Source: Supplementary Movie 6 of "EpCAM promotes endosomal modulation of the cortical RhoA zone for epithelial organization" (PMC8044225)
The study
The authors use single human intestinal epithelial cells (Caco2) plated on collagen to test what the epithelial transmembrane protein EpCAM does in cell shape, the actomyosin network and signalling by the small GTPase RhoA. They compare control cells, cells with EpCAM knocked down by shRNA, and knockdown cells given back EpCAM.

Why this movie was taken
It is the control condition (shNT, non-target shRNA) for live imaging of active RhoA. The single grey channel is AHPH-mCherry, a location biosensor derived from the C-terminal end of anillin that binds GTP-loaded (active) RhoA; brighter means more probe at that place. No other structure is labelled. One panel, spinning-disc microscopy with a x100 objective, one image every 5 s for 2 min (25 frames); the printed clock runs from 00:00 to 02:00 (min:s). Scale bar 10 µm.

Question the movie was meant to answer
Where is the active RhoA probe in a control cell, and does its signal move or change over two minutes, and how?

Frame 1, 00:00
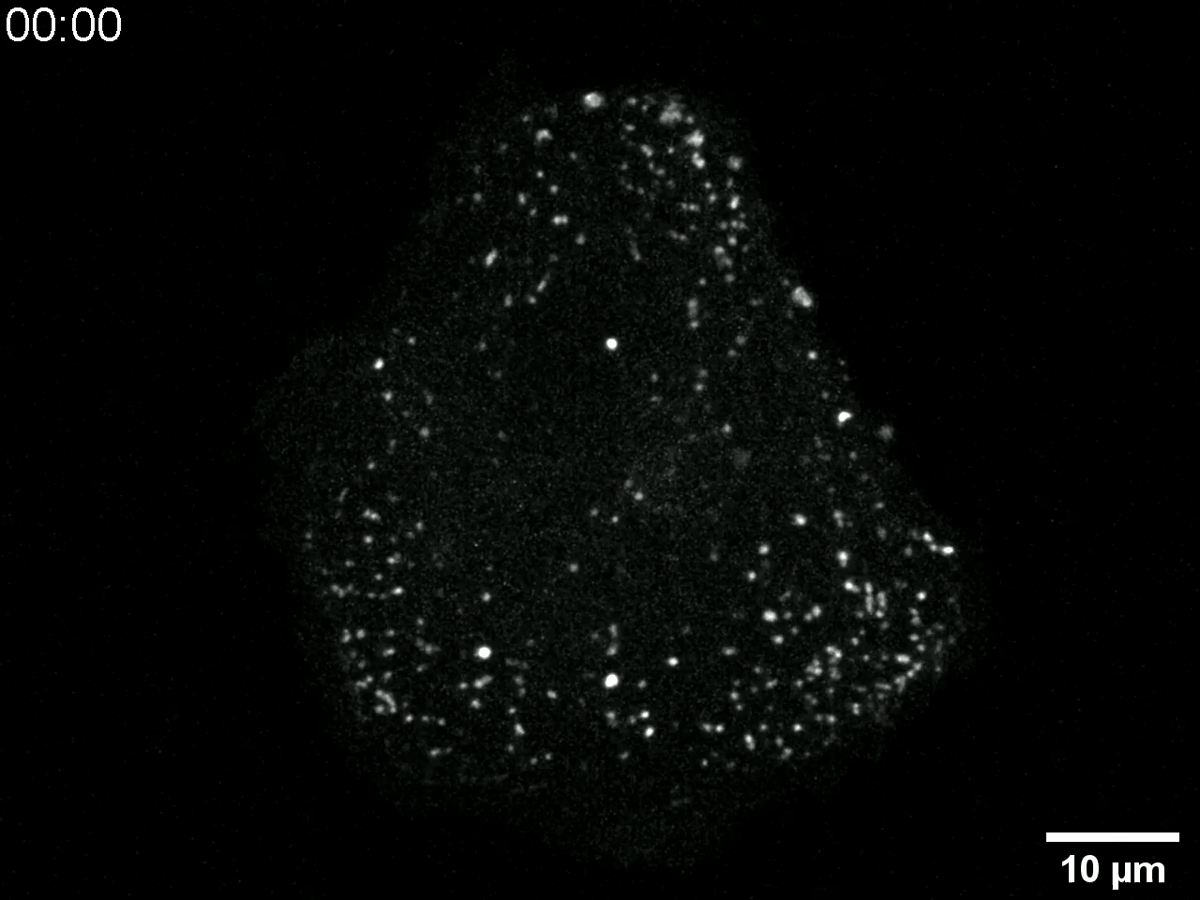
This is a single Caco2 cell, an intestinal epithelial cell, spread on collagen without neighbours, so it must organise its contractile cortex without cell-cell junctions. RhoA is a membrane-anchored switch: exchange factors (GEFs) load it with GTP and GAPs turn it off. In its active form it drives ROCK, which raises myosin-II activity, and formins, which build actin filaments. Contraction therefore depends on where RhoA-GTP sits and how quickly it is delivered, turned off or moved. AHPH-mCherry reports that location, and this control cell, which keeps its EpCAM, sets the baseline for the knockdown.

At the start, the probe is concentrated in many discrete puncta, mostly under a micrometre across, rather than in a continuous cortical belt. They crowd a band several micrometres deep inside the cell margin, especially at the rounded corners, while the centre holds only a few, some very bright. The outermost rim of the base is faint and nearly free of puncta. Some puncta line up in short rows, perhaps along actin bundles. The puncta could be vesicles carrying active RhoA, small cortical patches, or in part probe aggregates; AHPH also contains a lipid-binding PH domain. One still image cannot separate these, but their movement and lifetime over two minutes may help.

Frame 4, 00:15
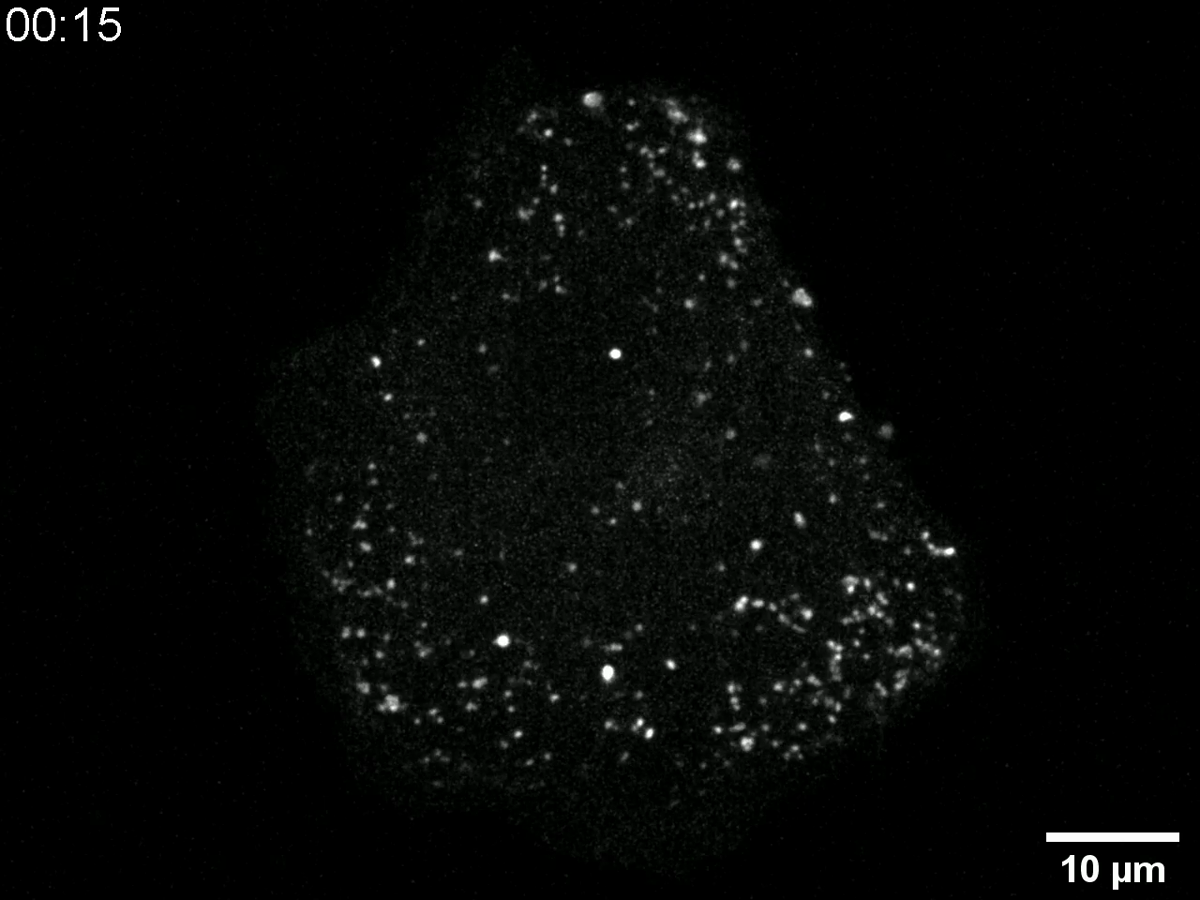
The control cell keeps its RhoA probe in discrete carriers, a minority of which travel while the rest pause or creep; the cell outline and the overall peripheral pattern hold. Over 5 s about 60% of the clear puncta still have a counterpart within 0.3 µm, ten times more than chance alignment would give. One very bright punctum in the basal part of the cell travels first inward and then sideways, covering about 1.7 µm net in 15 s (roughly 0.1 µm/s). Another, nearer the apex, shifts about 0.8 µm toward the centre in the first 5 s, then pauses. Several large puncta at the margin barely move, so the cell as a whole is not drifting.

Compact puncta that keep their brightness while stopping and turning are better explained by vesicles than by local cortical pulses, which would brighten and fade in place. Motors on microtubules or actin could carry them, though neither is labelled. In the crowded basal corner, the short rows break up and a new curved row appears several micrometres farther in. The rows noted earlier are therefore transient, and do not show stable bundles. Images 5 s apart are too sparse to track most small puncta there.

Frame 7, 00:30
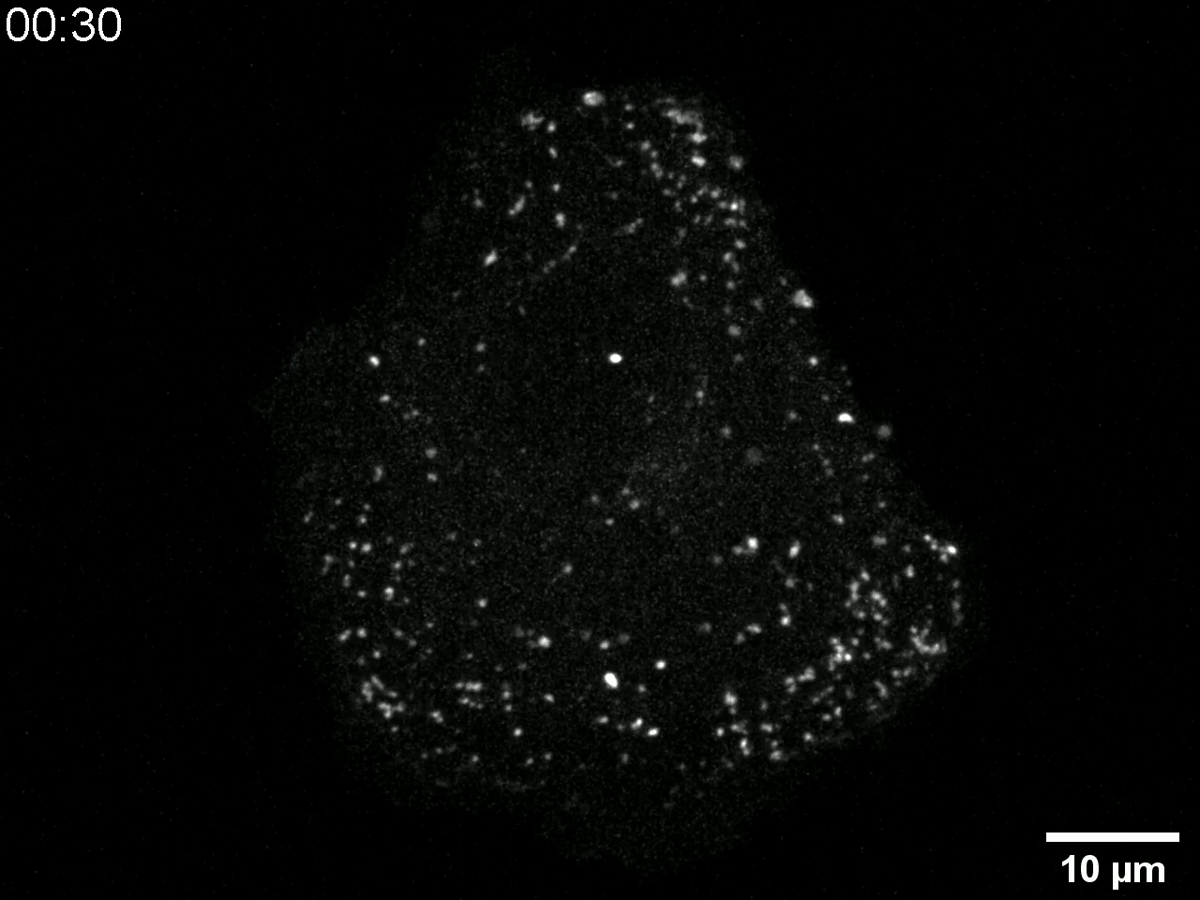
The control cell moves at least some RhoA-probe carriers in fast, intermittent runs. One very bright basal punctum becomes a row of three beads about 2 µm long by 00:20. Each bead is about as bright as the original carrier and together they hold roughly twice its signal, whereas one vesicle blurred by motion would be spread thinner. The row is therefore more likely a stretching or separating cluster of vesicles, or one moving vesicle recorded several times if each image combines exposures or focal planes. By 00:25 only a much dimmer punctum lies ahead, about 3 µm from the start, and it has barely moved by 00:30. If it is the same vesicle, it may have left the focal plane; loss of probe is also possible, so dimming alone does not show RhoA switching off.

A neighbouring bright carrier shifts only about 0.6 µm, and the central one about 0.4 µm, so runs and pauses coexist. The inner curved row scatters within 5 s, while faint linear streaks appear below the apex, favouring directed, motor-driven transport over diffusion. Large marginal puncta stay put, and the peripheral bias persists without a visible change in cell shape.

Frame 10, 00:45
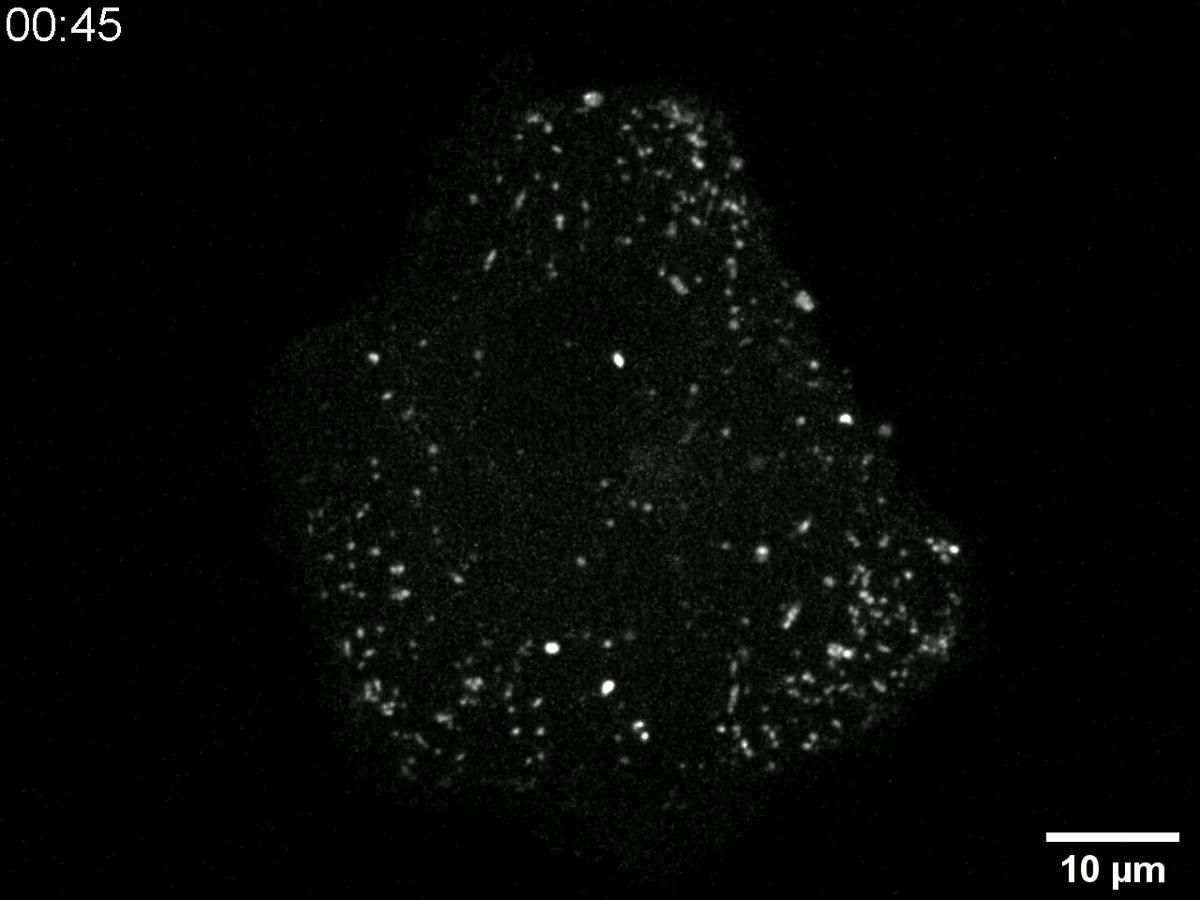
The control cell keeps shuttling RhoA-probe carriers while its overall peripheral pattern persists, but brightness does not follow movement simply. The dim basal punctum brightens strongly over 15 s while shifting only about 0.7 µm. It returns to about the signal of the carrier that ran at 00:15–00:20, so the same vesicle probably came back into focus; fusion or fresh recruitment of probe could look similar, and a local rise in active RhoA is not shown.

In the crowded basal corner, small puncta gather closer to the cell edge: signal at the outermost margin rises by about a fifth between 00:30 and 00:45, while the strip just inside loses some. The probe is therefore shifting outward there rather than rising across the corner.

A small basal carrier stretches into a streak about 1.5 µm long by 00:35 and is no longer identifiable at 00:40, consistent with a rapid run, probably out of focus. Two puncta nearby draw together, then separate slightly and reorient without merging. By 00:45, a beaded line about 4 µm long has formed at the inner edge of the crowded basal corner, probably vesicles on a shared track. The brightest central and basal carriers move only 0.3–0.6 µm, so pauses still interrupt transport.

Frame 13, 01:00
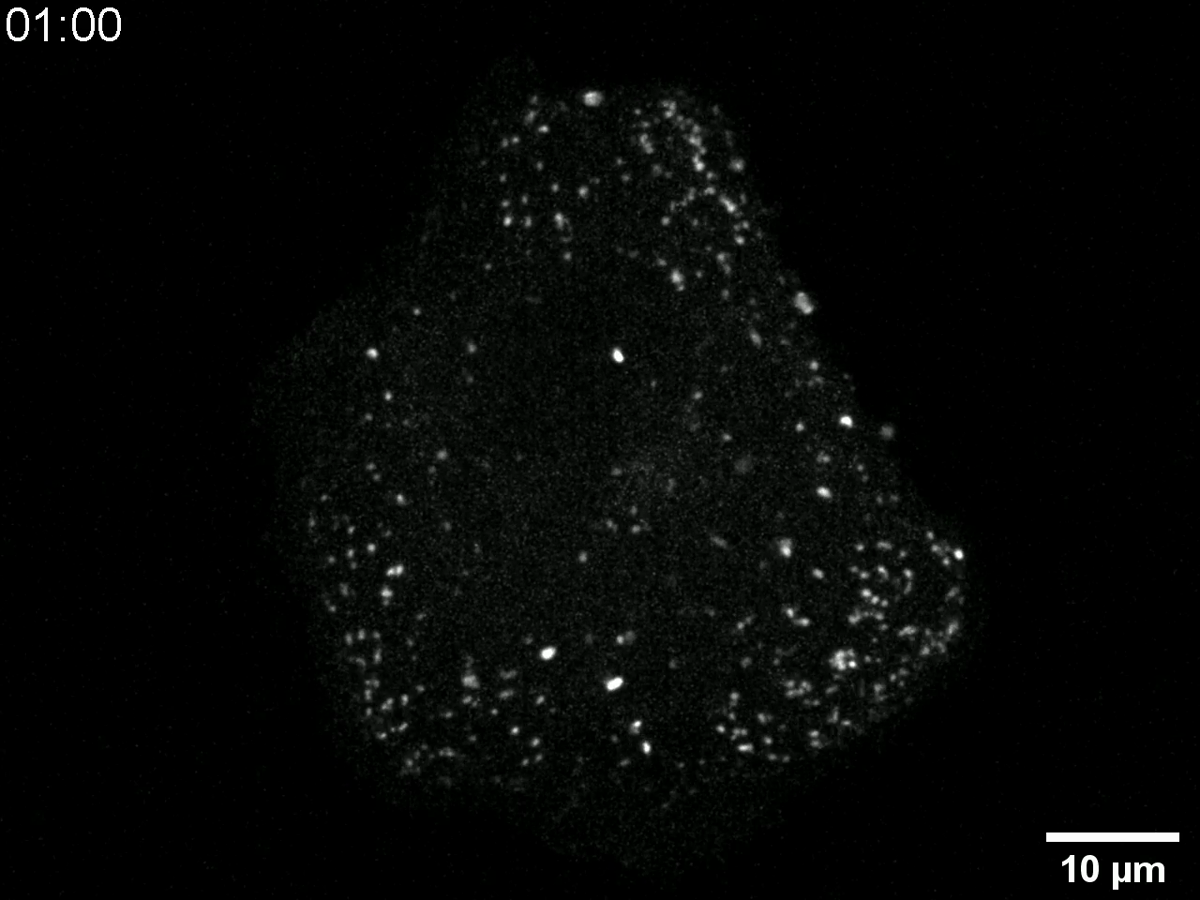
The control cell shows its clearest run-and-pause transport so far. A short streak just inside the flank, above the crowded basal corner, is best matched by a punctum about 3 µm farther toward the apex 5 s later. That would be roughly 0.6-0.7 µm/s, in the range of purified kinesin-3, which moves early endosomes (median 0.8 µm/s; PMC10662051), and too fast and directed for diffusion of a vesicle this size. It then stays within about 0.5 µm until 01:00 and remains bright, so the run carries probe to a new site rather than ending in its loss.

The bright carrier beside it moves toward the same flank more slowly, about 1.8 µm in 15 s. It broadens without losing total signal, so it is changing shape or consists of several vesicles rather than shedding probe. The beaded line scatters into separate puncta by 00:50, showing another brief alignment. The close basal pair separates from about 1 to 1.8 µm, so the two are probably not tethered. The brightest central carrier scarcely moves and the cell outline persists. At the tips of both basal corners the extreme margin now carries about half as much probe again as at the start, so carriers are collecting at the edge there.

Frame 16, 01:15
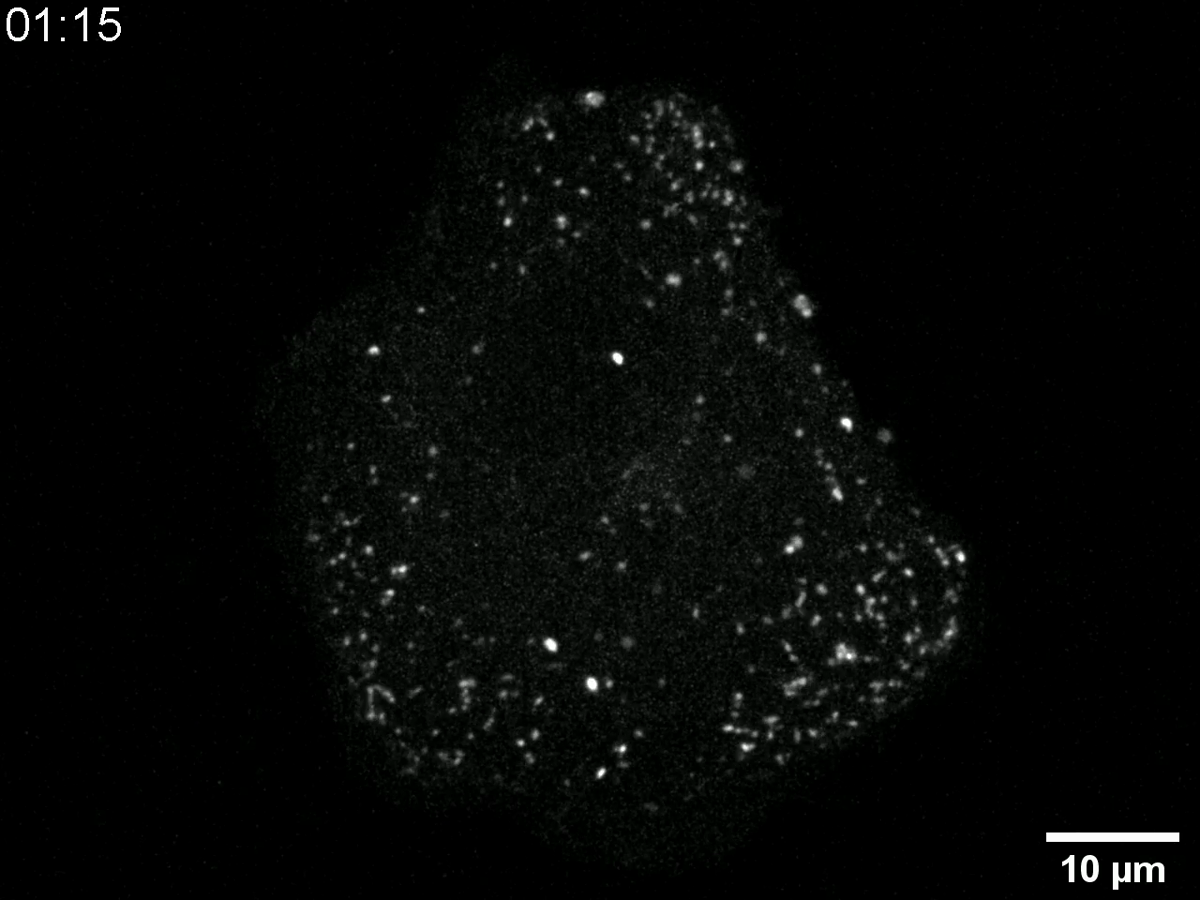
The control cell turns one of its brightest RhoA-probe carriers around mid-transport. By 01:05 the brighter basal punctum becomes a streak about 2 µm long, having gone roughly 3 µm inward and sideways toward its bright neighbour (about 0.6 µm/s). It then swings back about 1.3 µm and slows. The two close to about 2.6 µm but stay separate. Elsewhere, cargo reverses like this when opposing motors share a vesicle or it switches tracks; either is possible here.

The close basal pair travels independently: the lower member runs about 3.8 µm along the base in 10 s and stops, and the upper then follows about 1.7 µm. That argues further against a fixed tether but fits a shared path. Both remain compact, so transport still explains this better than in-place RhoA pulses.

The broad flank carrier resolves into two lobes by 01:10, supporting clustered vesicles, though fission is possible. The central carrier, peripheral bias and outline persist.

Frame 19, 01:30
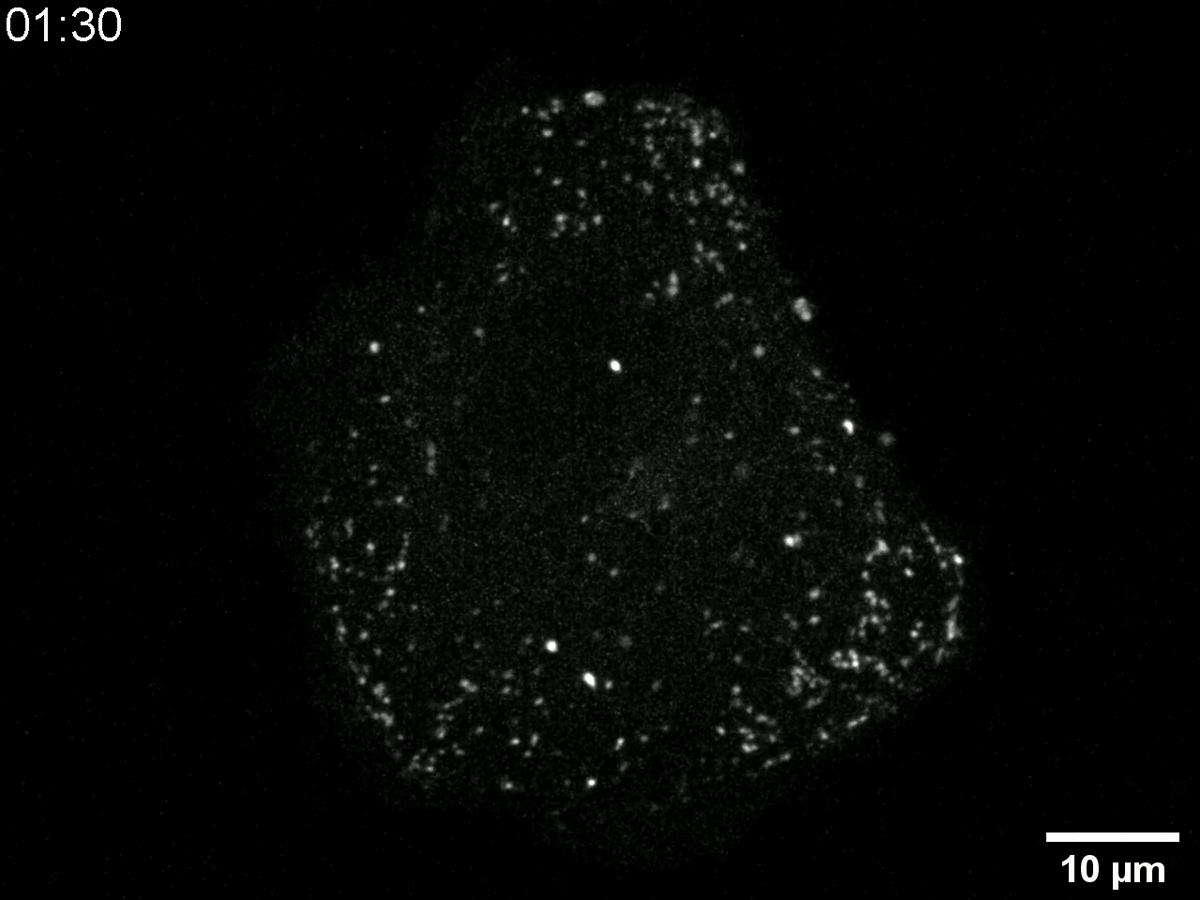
The control cell sends one of its brightest RhoA-probe carriers back over the same short path. The basal carrier that reversed earlier pauses, jumps about 1.5 µm toward its bright neighbour by 01:25, then returns about 1.3 µm by 01:30. A small punctum beside it stays put, so this is not cell drift. Repeated approach and return suggests a track with opposing motors, or an elastic tether. Compact brightness throughout argues against RhoA switching on and off in place.

The two flank lobes separate to about 1.8 µm, then close to under 1 µm as the brighter one swings back. Lasting fission is therefore not supported; loosely linked vesicles, or one deforming compartment, fit better.

The carrier that ran apically to the flank earlier now moves about 1.1 µm back toward the basal corner by 01:25 and leaves that site by 01:30, so its stop was temporary. Puncta in both basal corners form new rows following the margin, probably along shared tracks, while the peripheral bias and outline hold.

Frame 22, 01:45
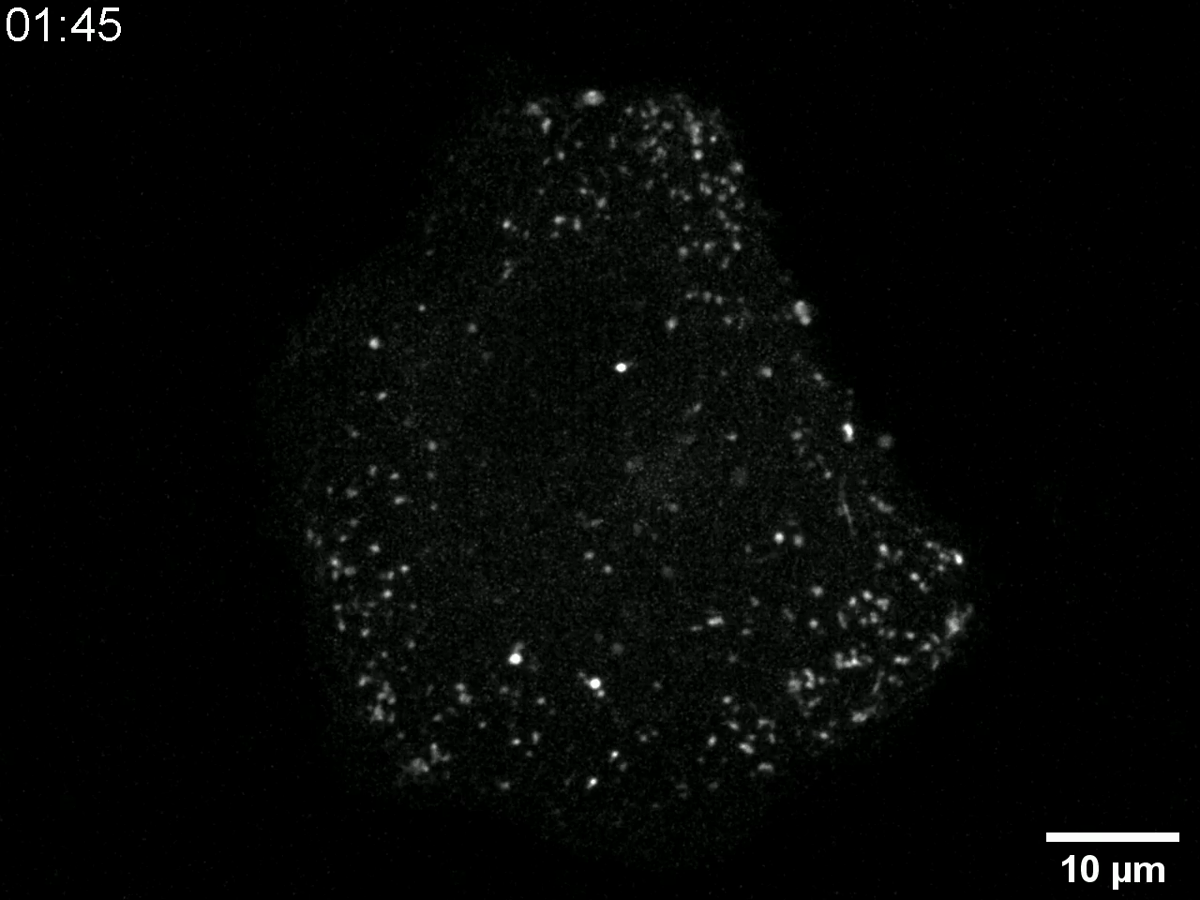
The control cell pulls its two brightest basal RhoA-probe carriers apart, so they are transported independently. One barely moves until 01:35, then runs about 2 µm away from its neighbour in 5 s and slows; their spacing grows from about 3.8 to 6.3 µm. That argues against a link between the two, although motor reversals or a tether to something else could still explain the earlier back-and-forth.

At the tips of both basal corners, probe at the extreme margin condenses from rows of puncta into hazy patches about 2 µm across, in which single puncta are no longer resolved. In the less crowded corner the tip now holds about twice its starting signal. Carriers docking or fusing at the surface, or RhoA activation in the cortex, could each produce this; the outline does not visibly change.

The flank lobes separate into two compact puncta about 1.5 µm apart, favouring loosely associated vesicles, though they have rejoined before. Near the apical flank, a punctum probably travels about 3 µm toward the cell body between 01:40 and 01:45 (roughly 0.6 µm/s), so fast runs also lead inward. A thin, faint line about 4 µm long appears above the crowded basal corner at 01:45; it could be a membrane tubule or a vesicle in rapid motion. The central carrier moves only about 0.5 µm.

